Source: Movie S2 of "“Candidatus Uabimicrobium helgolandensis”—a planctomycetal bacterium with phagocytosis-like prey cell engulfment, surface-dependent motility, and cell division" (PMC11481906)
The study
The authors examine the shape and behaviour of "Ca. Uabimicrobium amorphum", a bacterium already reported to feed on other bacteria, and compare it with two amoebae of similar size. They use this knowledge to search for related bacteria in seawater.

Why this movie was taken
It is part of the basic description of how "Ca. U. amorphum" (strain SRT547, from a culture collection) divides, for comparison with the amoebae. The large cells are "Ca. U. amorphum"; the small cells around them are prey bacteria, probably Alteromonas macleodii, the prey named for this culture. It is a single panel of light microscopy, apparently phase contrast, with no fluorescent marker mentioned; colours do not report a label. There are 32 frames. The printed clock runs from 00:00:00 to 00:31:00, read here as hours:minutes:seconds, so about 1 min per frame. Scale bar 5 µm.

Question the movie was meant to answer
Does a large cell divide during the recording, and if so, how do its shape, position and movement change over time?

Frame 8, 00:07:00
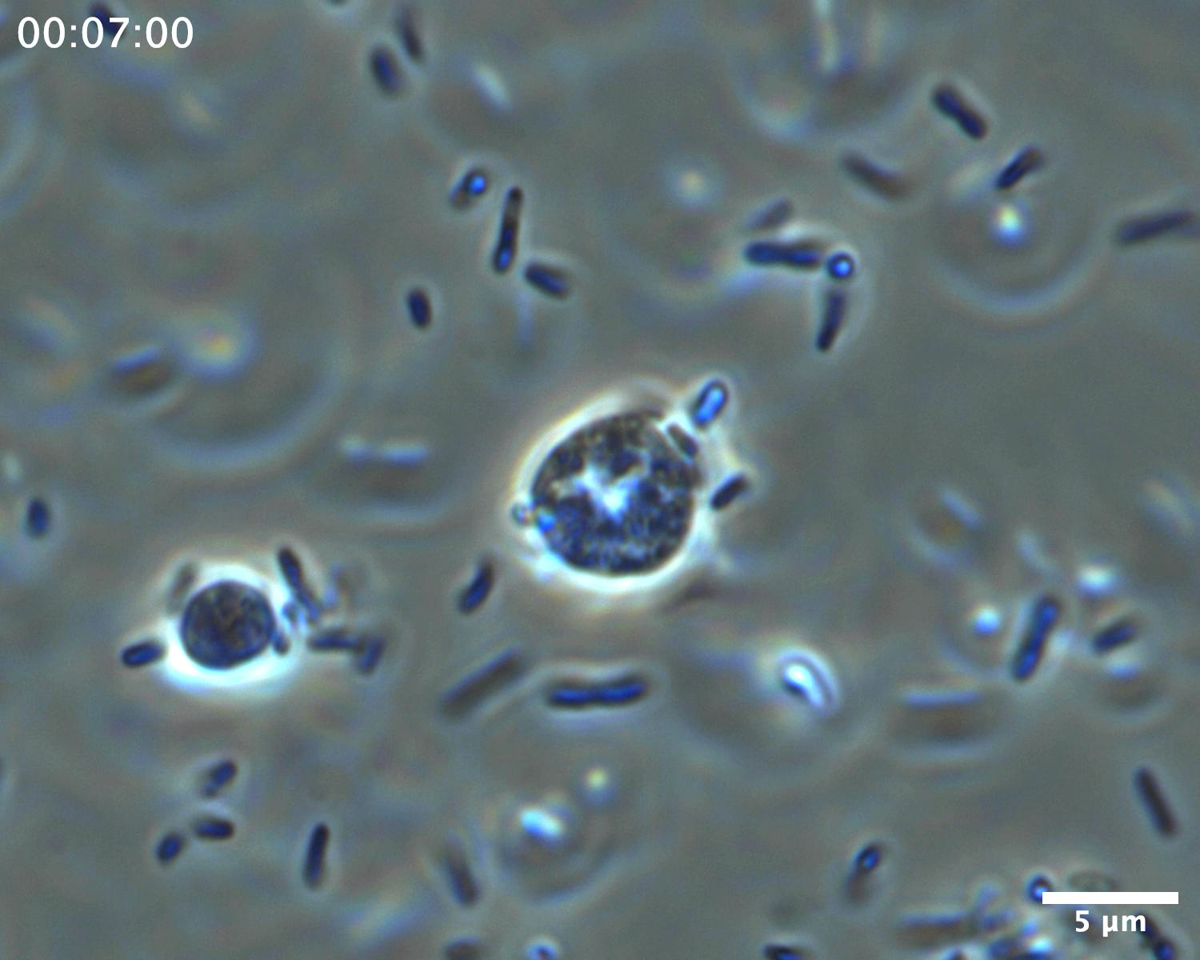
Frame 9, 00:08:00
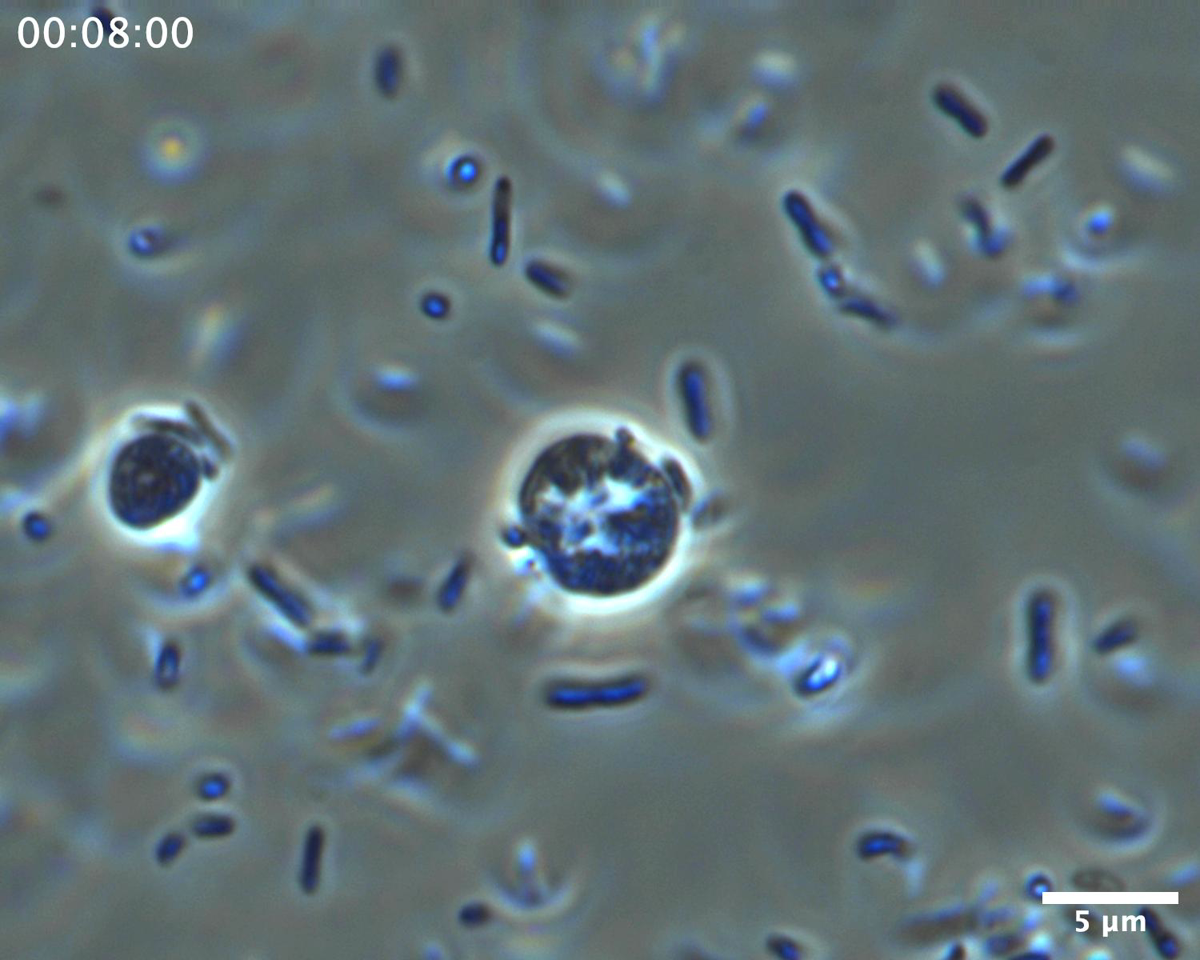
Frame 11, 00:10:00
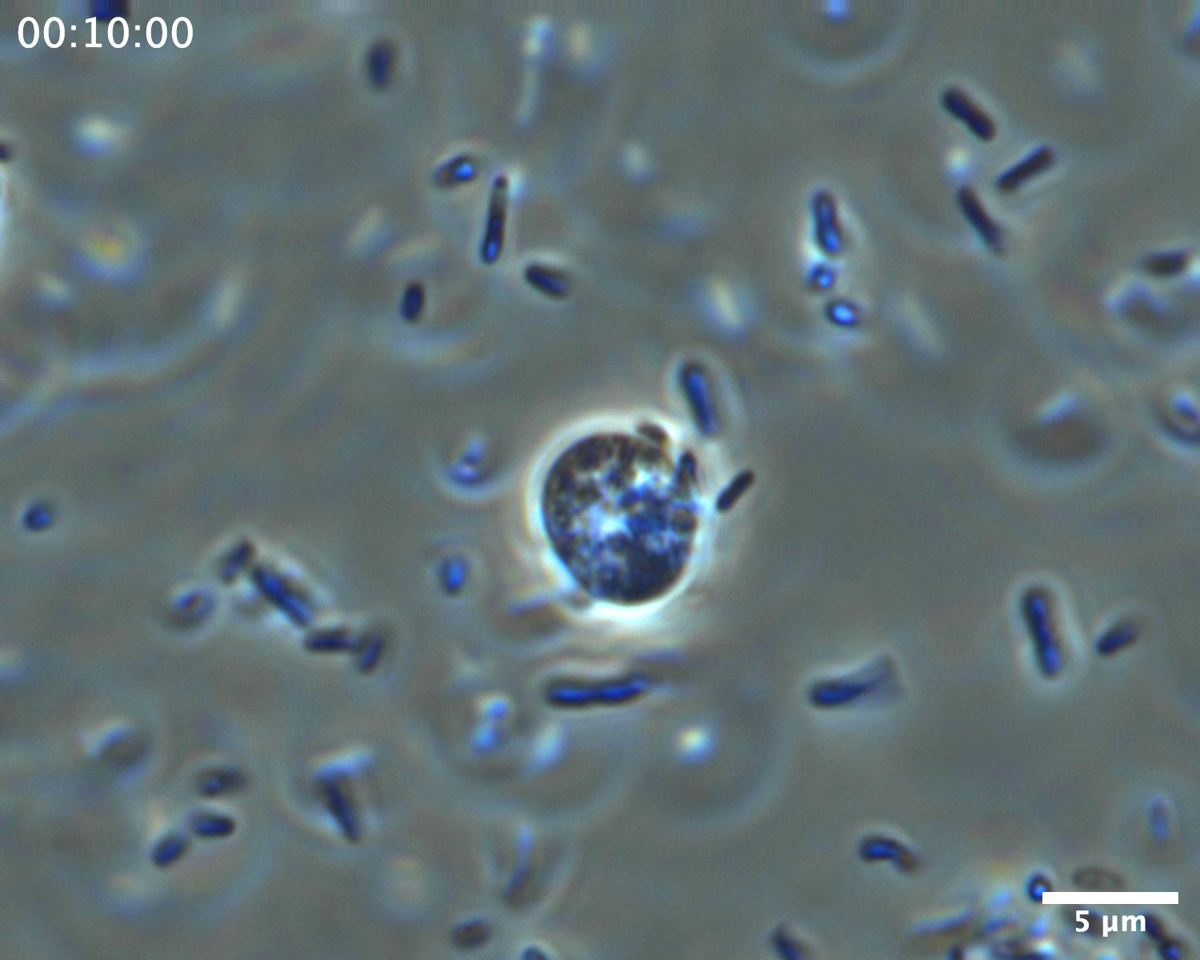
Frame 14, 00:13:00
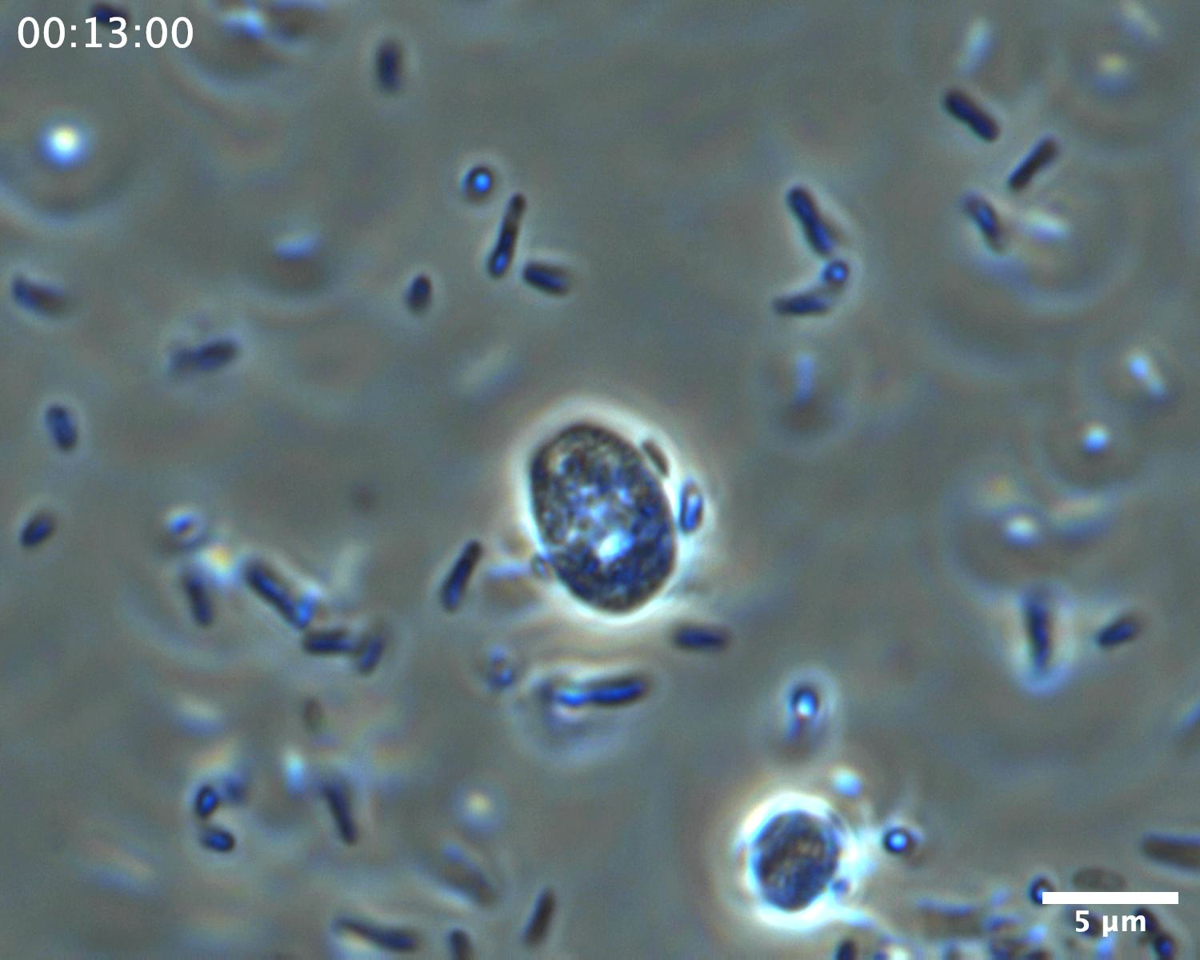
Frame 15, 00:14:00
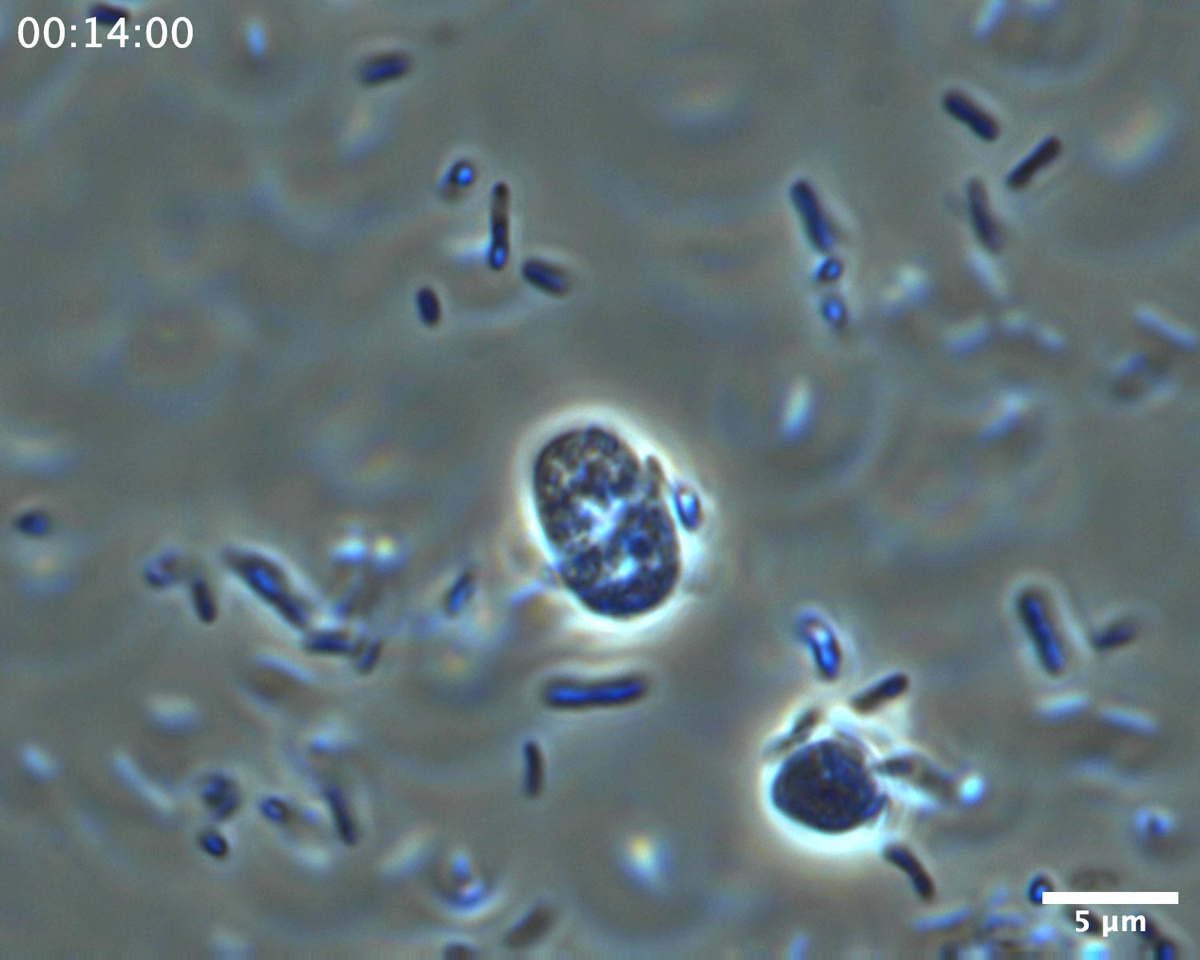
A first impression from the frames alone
The split may reduce cell volume at nearly constant envelope area, through loss of vacuole fluid. Seen: the parent is about 6 µm across with broad pale spaces at 00:06-00:09. It becomes slimmer and denser, and ends as two daughters, about 4 µm wide and about 5 by 3.6 µm. Inference: if all these cells are roughly rotationally symmetric, simple geometry puts the combined daughter volume roughly a third or more below the parent's, while total surface area changes little. No growth phase is seen in between. The large pale spaces also shrink, and the daughters, especially the rounder one, look denser. Expelling vacuolar fluid would create spare envelope for a soft cell to divide without fast envelope synthesis. From other work, wall-less L-form bacteria need excess surface relative to volume to divide. The main alternative is that the parent was flattened, so its projected area overstates its volume.

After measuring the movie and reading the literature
Apparent shrinkage at division may reflect cell flattening
In the one division filmed, the outlines suggest that the two daughters of this predatory bacterium hold about 40% less volume than the parent, but the undivided parent's own estimate rose by 30% in one minute beforehand, so outlines cannot establish a fluid loss and a change in cell height is the likelier, untested, cause.

The test that would decide this, measuring cell height through division, cannot be run on a single-plane phase contrast movie. What follows rests on one division.

A large predatory bacterium rounds up, stretches, and pulls into two daughters joined by a thread. The first reader proposed that it expels vacuole fluid, freeing envelope for two cells.

The outline change is real. Assuming each cell is a solid of revolution, the parent at frames 6-12 holds about 106 µm³ and the two daughters about 62 µm³, a ratio of 0.59, while estimated surface falls only to 0.89. Moving the traced edge keeps the volume ratio at 0.57-0.65. The daughters are darker and most bright spaces disappear.

The step from outline to volume is unsafe. In frames 1-4 the same undivided cell gives only 78-82 µm³. Between frames 4 and 5 the estimate rises from 79 to 103 µm³, with no overlap in 20 retracings and with attached prey trimmed off. A cell spreading on its substrate would do this; a round cell would have to gain 30% in a minute. The species was described as flattened, surface-attached and shape-changing (PMC6906331). From frame 5 to 28 the silhouette stays near 28-30 µm² while the estimate falls by 40%, and dividing a flat body at constant silhouette lowers such an estimate by geometry alone. A parent about 3.3 µm high would hold what the daughters hold; envelope would then have to grow by roughly 15-20%, the reverse of the proposal.

Several measurements do not favour this reading. Relative to frames 1-4 the daughters are still 21% lower. Darkening fits a denser cell as well as a thicker one. The bright spaces lag the volume estimate, but by how much depends on the threshold: at frames 23-25 the volume change is 73% complete and the bright-patch change 16-54%. The amoeba in Movie S3 showed a fall of only 7-20%. One roaming cell touching prey gave a 29% step with a poor outline, although two of three quiet cells in Movie S1 varied by under 4%.

Fig 1c shows one division of a second species with the same apparent shrinkage, and its daughters keep bright spaces. The source paper reports no volume or discharge in what I could read; the image of Fig S1 could not be opened. L-form work (PMC7434903) already holds the idea of surface excess, by growth.

I put flattening at about 70% and substantial fluid loss at 13%. Seen: outlines, darkening, loss of bright spaces in one cell. Untested: height, volume, mechanism.

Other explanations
1. True loss of at least 20% of volume by discharge of vacuole fluid (about 13%). For: 21-41% apparent fall depending on the baseline; darker daughters; bright spaces mostly gone by frames 29-31. Against: no discharge event seen at 1 min per frame; spaces lag the volume estimate at all four thresholds; daughters of the second species still hold bright spaces (Fig 1c, 1 division).

2. Rapid swelling at frame 5 then shrinkage, cell always round (about 5%, included in the 13%). For: follows the curve. Against: no paling at frames 4-5 (14 to 20 grey levels darker than background), and a 30% gain in one minute.

3. Mixed: mostly flattening, with a true loss below 20%, or spaces redistributed or digested (about 15%). For: silhouette sum falls about 10% at the end, and the remaining spaces lie mostly in the lower daughter. Against: frame 32 daughters are moving, so 62 to 52 µm³ may be shape.

4. Tracing or halo error as the main cause (about 2%). For: a roaming cell touching prey gave a similar one-minute step, 20.4 to 26.2 µm³ at frames 14-15, with an outline that bulged toward prey. Against: ratio 0.57-0.65 for every edge choice, and the frame 4 and 5 ranges do not overlap.

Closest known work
Nearest: PMC6906331 (opened), the first description of this organism. Same: flattened, shape-changing, surface-gliding cells, binary fission, vacuoles some of which have ducts to the outside. Different: no volume through division in the passages read. What is left as new is only one outline time course, with no established volume change.
PMC11481906 (opened): source paper; same division, no volume claim.
PMC7434903 (opened): L-forms divide by excess surface over volume; same geometric idea, but by surface growth rather than fluid loss.
PMC4510147, PMC4244569 (not opened, openings): L-form proliferation and membrane synthesis.
PMC12550850, PMC9224789 (not opened, openings): deflated adhered vesicles flatten; vesicle division review.
Six searches of titles and abstracts gave no bacterial division driven by vacuole discharge; this is a limited search.

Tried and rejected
- Threshold segmentation broke the parent apart at bright patches; not used.
- Earlier claim that the timing clearly contradicts fluid loss: withdrawn. At four thresholds the bright-patch change done by frames 23-25 is 16, 16, 35 and 54%, and by frames 13-16 from -18 to 44%, so it is threshold-dependent and noisy.
- Halo height as a thickness cue: parent 93-109 (frames 6-12), daughters 97-113; uninformative.
- Summed darkness as mass: rises from roughly 480 to 810-940; cannot be mass.
- Roaming non-dividing cells, main movie: 9 of 10 outlines usable, 19-26 µm³; frame 7 failed; one step of +29% with a poor outline beside prey. This weakens any claim that tracing is always steady.
- S1 non-dividing cells: 2 of 3 vary by under 4% (CV), largest step 8%; the third failed (step 1.39).
- S3 amoeba, 1 division, hand outlines: volume ratio 0.93 and 0.80, silhouette +33% and +23%. It shows silhouettes vary in crawling cells but does not reproduce the fall.

